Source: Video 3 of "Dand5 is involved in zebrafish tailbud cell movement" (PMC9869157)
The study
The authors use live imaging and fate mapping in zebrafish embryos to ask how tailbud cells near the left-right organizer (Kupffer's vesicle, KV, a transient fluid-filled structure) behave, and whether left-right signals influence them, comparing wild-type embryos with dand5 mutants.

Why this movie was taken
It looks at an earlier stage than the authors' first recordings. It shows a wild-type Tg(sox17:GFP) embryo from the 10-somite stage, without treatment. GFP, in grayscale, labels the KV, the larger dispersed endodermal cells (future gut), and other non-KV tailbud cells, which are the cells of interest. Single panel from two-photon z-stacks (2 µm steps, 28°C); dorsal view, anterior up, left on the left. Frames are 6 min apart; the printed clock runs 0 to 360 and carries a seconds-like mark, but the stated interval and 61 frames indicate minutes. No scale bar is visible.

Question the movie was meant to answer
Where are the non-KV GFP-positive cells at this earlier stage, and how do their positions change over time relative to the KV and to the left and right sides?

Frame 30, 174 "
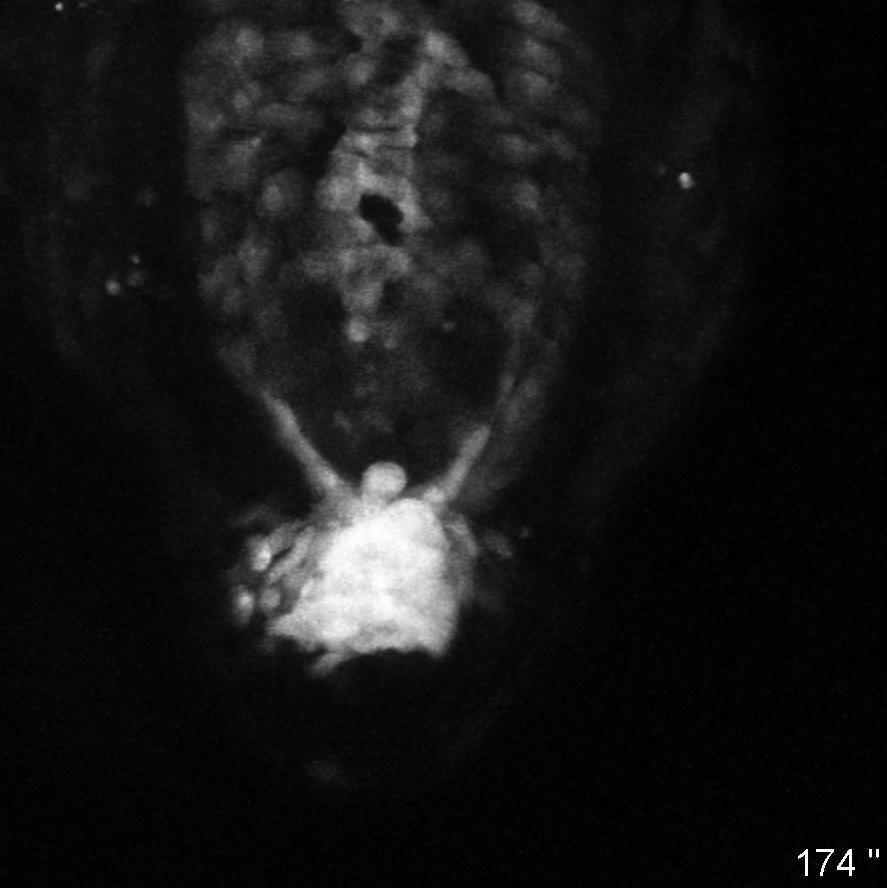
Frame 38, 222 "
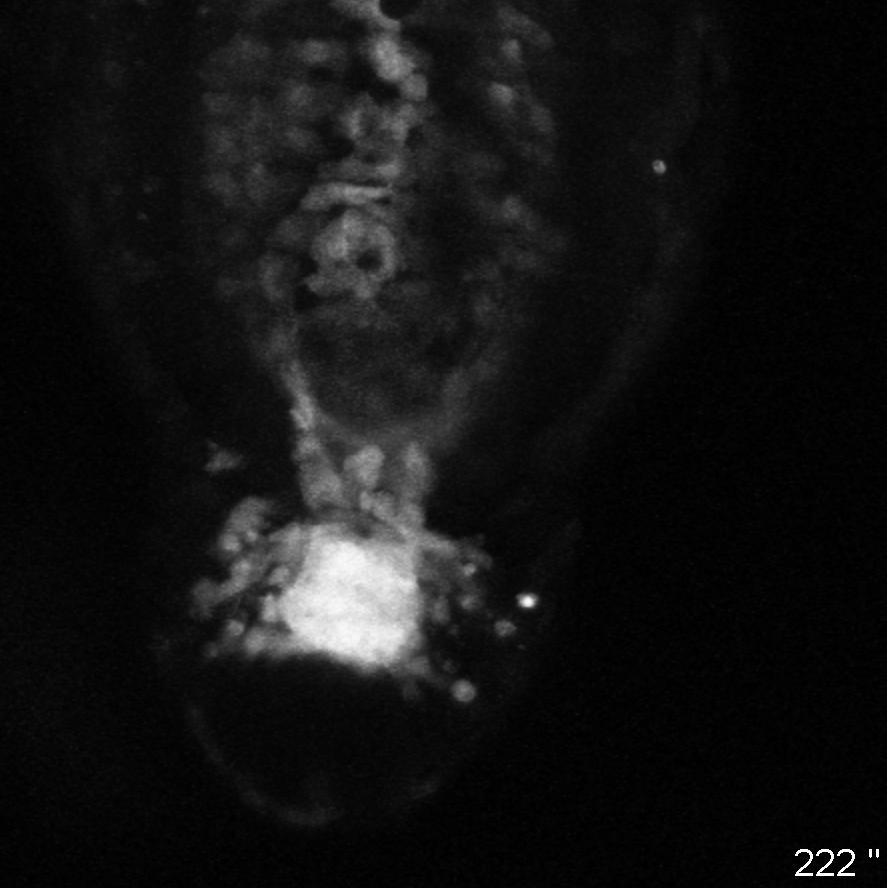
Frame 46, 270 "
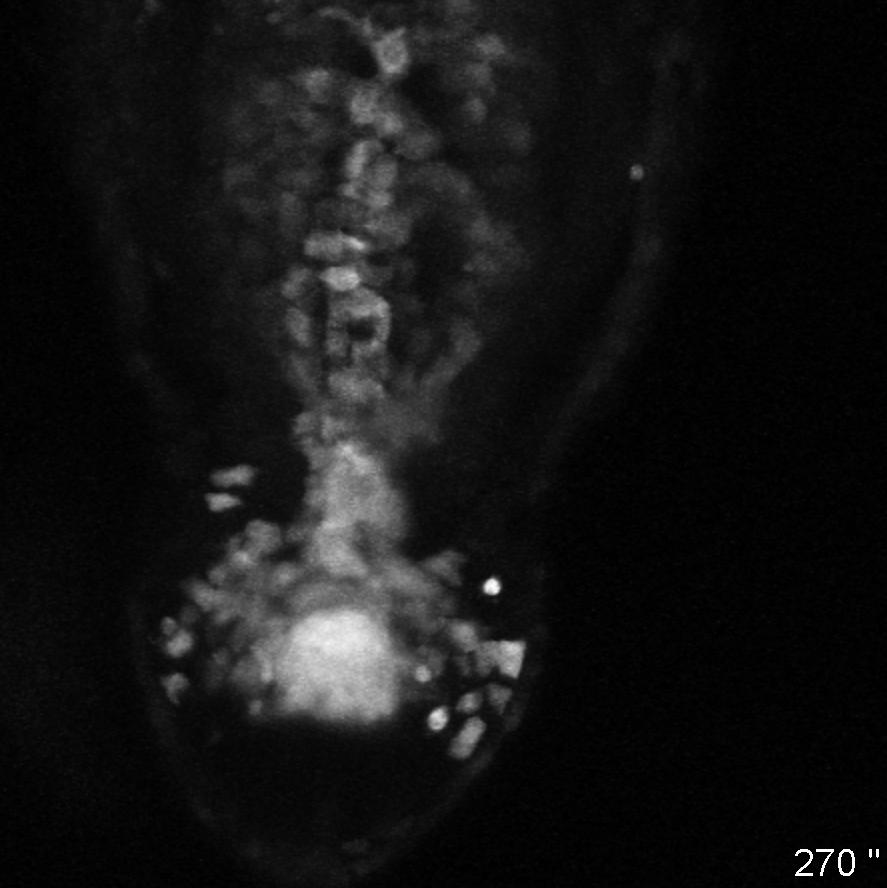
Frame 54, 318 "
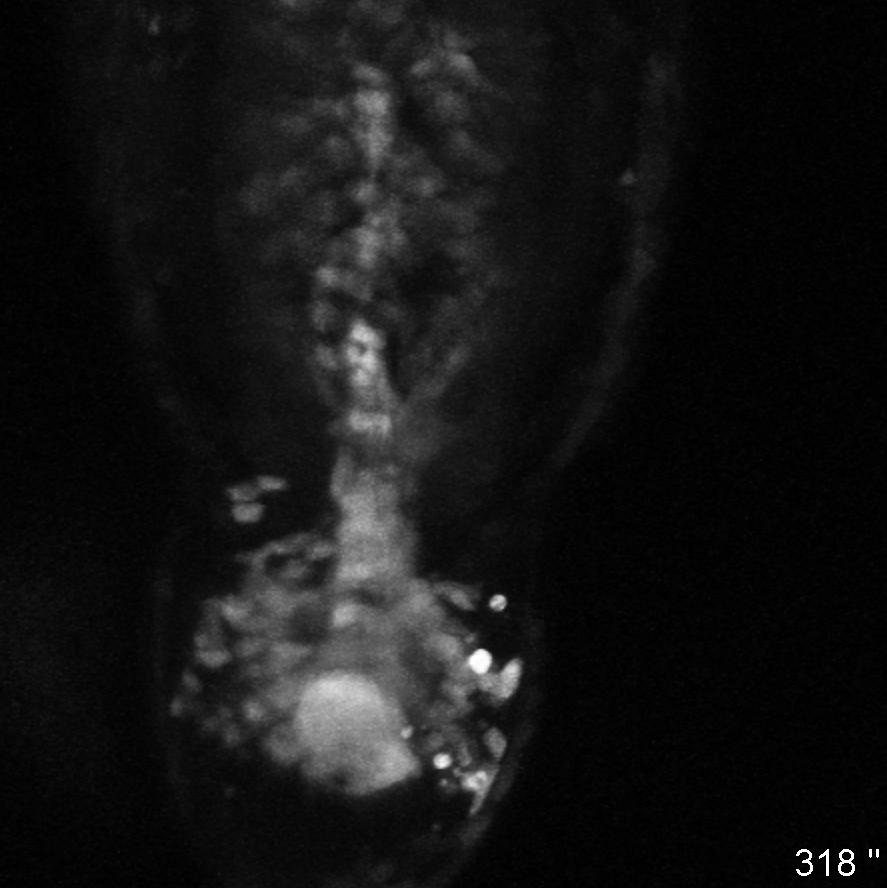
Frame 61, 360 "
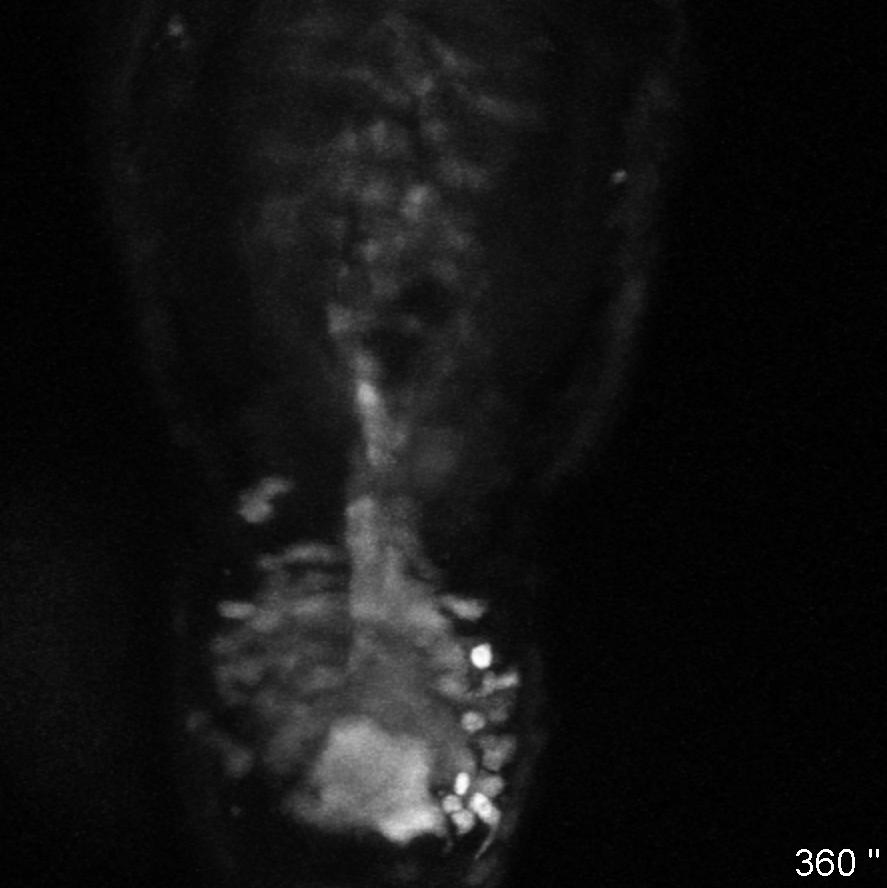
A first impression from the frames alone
Both flanks are populated, but left cells keep a lasting anterior lead. Seen: a clump loosens on the left by about clock 144-162 and fans out. From about 198 an isolated left group lies ahead of every separate right cell and stays ahead to 360. Right cells form a row of compact cells along the margin, reaching back beside and behind the core's front. Known: KV flow produces left-biased Nodal signalling by repressing dand5 on the left. Inference: the left cells may be displaced or retained more anteriorly, possibly through laterality signals. Tail roll, unequal depth, the left-leaning start and passive tissue flow are alternatives, and one embryo cannot separate them.

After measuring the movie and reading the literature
Left tailbud cells sit ahead of right ones
In this one zebrafish embryo, two or three labelled tail cells on the left stay ahead of the separate labelled cells on the right for the last two and a half hours or so, an asymmetry the paper already reports and marks with arrowheads.

Two tests this claim needs could not be run: correcting out-of-plane roll, which requires the 3D stack, and checking absence in a mutant at the same stage, because the dand5 movie lasts only 40 minutes.

Within those limits the description holds for this embryo. As the tail extends, the KV passes into a cluster of labelled tailbud cells and cells spread to both flanks. The left clump opens at about clock 150-180. An isolated left group of two or three cells is bright from clock 198 and stays ahead: in 28 of 28 frames in image coordinates, and 27 of 28 after axis correction, the exception being a frame contaminated by an endodermal arm. Against the foremost isolated right cell it leads in 22 of 22 frames with both tracked. At the four frames tested, in-plane tilt would have to be 17-20 degrees to erase the gap; measured tilt never exceeds 9.

Several measurements narrow this. Without the lead group, the left fringe leads in only 12 of 19 frames up to frame 52, so the clear early lead belongs to those few cells; the left median is nevertheless ahead in 20 of 20 frames from frame 42. Blob counts favour the left in only 15 of 28 frames. Loose right cells are visible before the left clump opens, so the left-first order in the legend is not obvious here. The lead group has no visible path from the fan: it brightens in place at frames 31-34, and may have travelled outside the visible depth.

The motion is mostly relative. The front member moves 12 px forward in frames 34-42; the rear member then moves 19 px backward while the core recedes about 150 px. That cells are retained in flank tissue is an inference, and a laterality cause is untested in this movie.

Video 1 shows the same side by eye, but automated measurement failed with inconsistent output. Video 2 looks like that same embryo and Video 4 ends too early. The count is therefore one independent repeat, by eye.

The paper already reports the finding. Figure 2A is this movie, with arrowheads on the same left group and right cell; the text states the left-anterior bias, and Figures 1 and 3 quantify it in wild type and show no significant difference in dand5 mutants. It also gives counter-evidence: half of wild-type embryos depart left-first, and Kaede labelling shows no significant anterior bias. The finding is real and published, and scores low for novelty.

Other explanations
(1) Out-of-plane roll or unequal depth: not testable in a projection. In-plane tilt is too small at the four frames tested. Against exclusion: left cells are dim and right cells bright late, the tail outline becomes visible at frames 28-30, and the core shifts right at the end. About 20% as the main cause in this embryo.
(2) The foremost left group is not from the visible fan but surfaces from depth or becomes newly visible: it brightens in place at (199,474) without a visible path. It could still be a cluster cell that travelled outside the visible depth. About 35%, compatible with the main explanation.
(3) Passive tissue flow: apparent midline pattern moves 84-136 px posteriorly in frames 33-61, more than the left lead; the right skin patch moves 3 px posteriorly and 58 px inward. Projection patterns can change with depth, and a synthetic shift was the only control.
(4) Chance side per embryo: the paper finds left-first departure in 50%, right-first in 25% and both in 25% of 12 wild-type embryos, so one embryo says little.

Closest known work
PMC9869157 (opened; the source paper): same movie, same finding, with statistics and dand5 mutants; nothing of the main finding is left as new. PMC12211557 (opened, passages read): dispersal and migration of KV-derived and sox17:EGFP cells after KV collapse in zebrafish; no left-right difference of these cells in the passages read. PMC9260042 (search opening only): dmrt2/myf5 link early somitogenesis to left-right axis in Xenopus. Left as unreported detail: the untraced, in-place appearance of the foremost group.

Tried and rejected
Automated front detection in Video 1 failed twice: the core position jumped and stalk or background cells entered the side windows. Some outputs put the right ahead of the left, so they neither support nor refute; Video 1 is judged by eye. The right front in frames 34-35 is contaminated by the endodermal arm. The first tissue-flow attempt crashed; redone with template matching, which recovered a synthetic shift. A sudden whole-stack jump at frame 34 was sought: frame-to-frame change there is ordinary (0.173 against a 0.143-0.244 range), which does not exclude gradual depth change. An early automatic right track (frames 34-61, starting at 497,621) probably switched cells near frames 37-39 and is not used. Searches gave only the source paper as a direct match.

